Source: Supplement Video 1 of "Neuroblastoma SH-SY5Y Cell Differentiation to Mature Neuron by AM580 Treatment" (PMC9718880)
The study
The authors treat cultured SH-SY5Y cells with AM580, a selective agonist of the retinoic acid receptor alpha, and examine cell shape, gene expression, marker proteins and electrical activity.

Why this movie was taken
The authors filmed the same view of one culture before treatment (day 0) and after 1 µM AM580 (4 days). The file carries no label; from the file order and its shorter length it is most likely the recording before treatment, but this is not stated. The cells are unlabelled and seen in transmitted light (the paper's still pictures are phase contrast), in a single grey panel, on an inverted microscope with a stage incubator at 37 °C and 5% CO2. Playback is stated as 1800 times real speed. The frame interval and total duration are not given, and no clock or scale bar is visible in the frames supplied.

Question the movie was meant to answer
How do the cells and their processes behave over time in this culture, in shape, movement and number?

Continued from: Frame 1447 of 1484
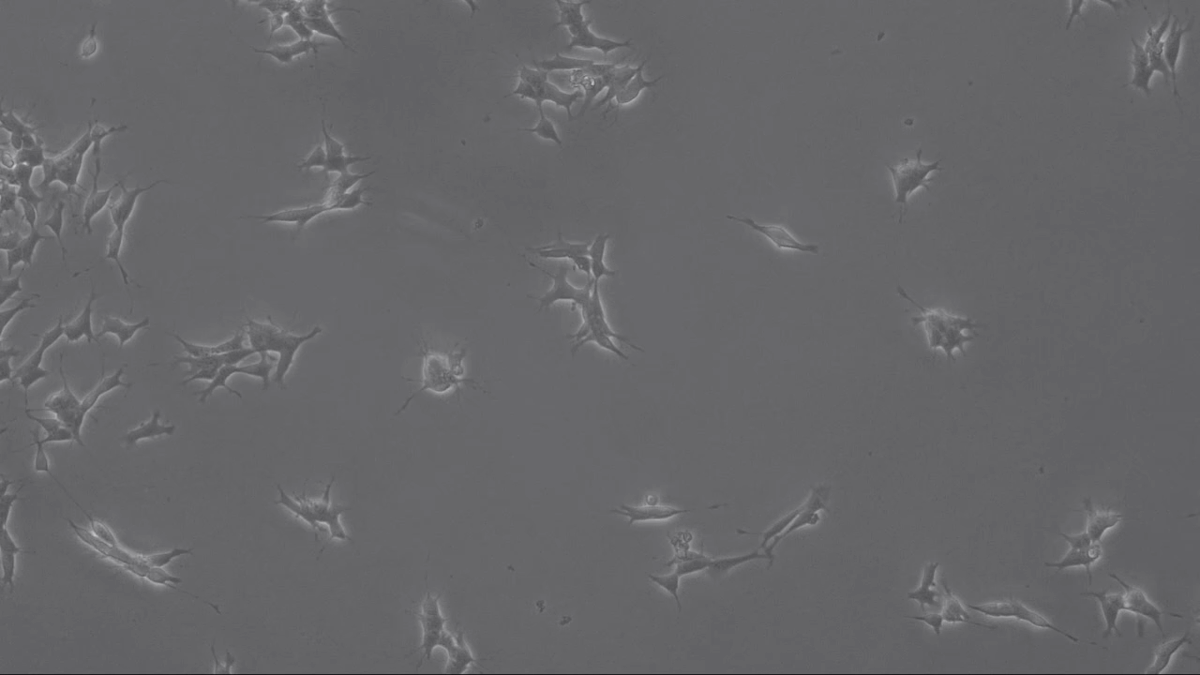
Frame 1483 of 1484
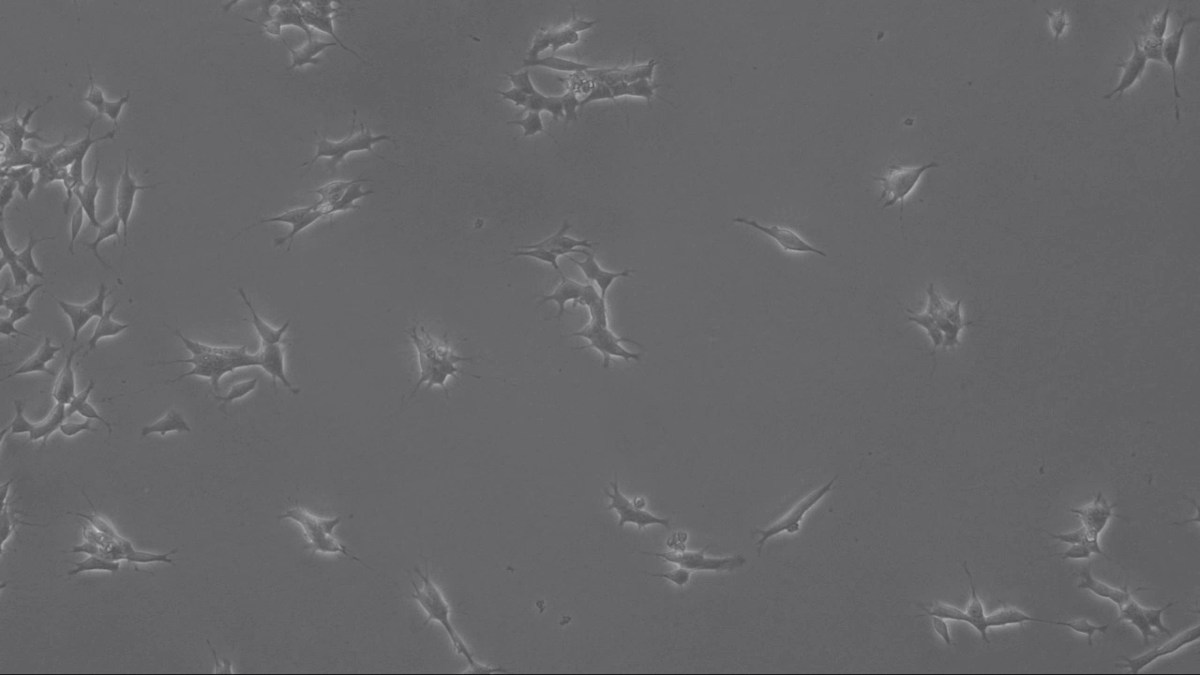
The cells end the recording still trading contacts. The long edge spindle appears to resolve into an upper spindle and a lower multipolar cell, which trails a thin beaded strand and draws back toward the colony. This supports two cells end to end, with no rounding to suggest division. The small triangular cell's tentative touch becomes a side-by-side contact with its neighbour.

The rosette holds its place but sheds a small spindle underneath, while its outer cell sends up a long process. Below, the slender pair contracts into a compact, many-armed cluster.

In the lower central group the right-hand arm thins, parts and becomes one smooth spindle, probably because traction outpulled the junction. The round bodies stay attached to the other cells. At the lower right, separate cells rejoin as a chain, and the upper cluster reopens around bare substrate.

Movement, reshaping and regrouping thus continue to the end without a lasting neurite network. No cell cleaves visibly in this last interval, but the divisions already seen show a culture that is still proliferating.

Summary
SH-SY5Y cells crawl by extending processes, gripping the dish and contracting. Cell-cell adhesion gathers them, traction pulls them apart, and division adds new cells. Times are frame numbers. If playback is 30 frames per second (an assumption), the stated 1800-fold speed means about one minute per frame and 25 hours in all.

At frame 1 the cells are mostly single or in small groups, with short processes. By frame 4 they are already withdrawing extensions, and by frame 40 they are travelling and exchanging partners. Groups then cycle between compact and open states. The left-hand colony forms a mesh by frame 235, loses it by 250 and reopens by 808. An edge chain advances and detaches by 967, recruits a cell by 994 and loses recruits by 1093. Its remnant forms a rosette by 1279, which flattens by 1357 and ends apart from the colony.

Throughout, cells round into bright spheres, in several cases for about 20–30 frames, and pinch into two lobes, for example near 184, 247, 349, 532, 598, 733, 838, 1009, 1312 and 1408. Unusually long processes at the lower right, seen at 967, are withdrawn by 1093. Regrouping continues at frame 1483, with no lasting neurite network.

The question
The movie answers the question clearly for shape and movement, and partly for number. Process turnover is visible at frames 1–4 and 250–253, and the loss of longer processes at 967–1093. Cells move unevenly: many change partners, while some hardly travel. Groups form and break throughout (40, 235, 808, 967–1093, 1333–1483).

The culture is proliferating, because more than a dozen cells cleave in view. The cell-covered area rises from about 10% to 14% of the field. At the left edge it roughly doubles by frame 250, which is too fast for the few divisions seen, so cells must also enter there. Cell number itself was not counted, and deaths are hard to score. Active division, short processes and no network fit an untreated culture. The companion recording opens on an arrangement close to the one that ends this movie, so this one very probably came first. One recording still cannot show an AM580 effect.

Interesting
1. Two kinds of rounding. Most spheres that cleave do so within about 30 frames, but others stay round for 40–50 frames or more and respread singly (391–445, 709–763). The mid-field bipolar cell pinches into two lobes at 1312 yet looks like one cell from about 1336. Cytokinesis may have failed, leaving two nuclei, or the daughters may overlap; the lower-left pair that cleaved near 946 looked single until about 1012. I am confident of the shapes, not of the cause. A DNA label and a membrane marker would separate these.

2. Groups that open and close. The colony and upper cluster repeatedly open around bare substrate, and bridges fail. This could reflect a balance between contractility and weak cadherin adhesion. I am confident of the cycling and moderately confident of the mechanism. Traction force microscopy, with cadherin or myosin perturbation, would test it.

3. Small round bodies that neighbours carry. One cell shrinks to a sphere (about 1120–1198), dims and is picked up by a larger cell. Small bodies still cling to that cell when it divides near 1408. Grape-like bodies bud out beside the lower central group near 1294 and remain attached at 1483. They are probably remnants of dying cells, perhaps being cleared by neighbours, but my confidence is low. Annexin V, a membrane-integrity dye, a nuclear label and a lysosomal marker would help.

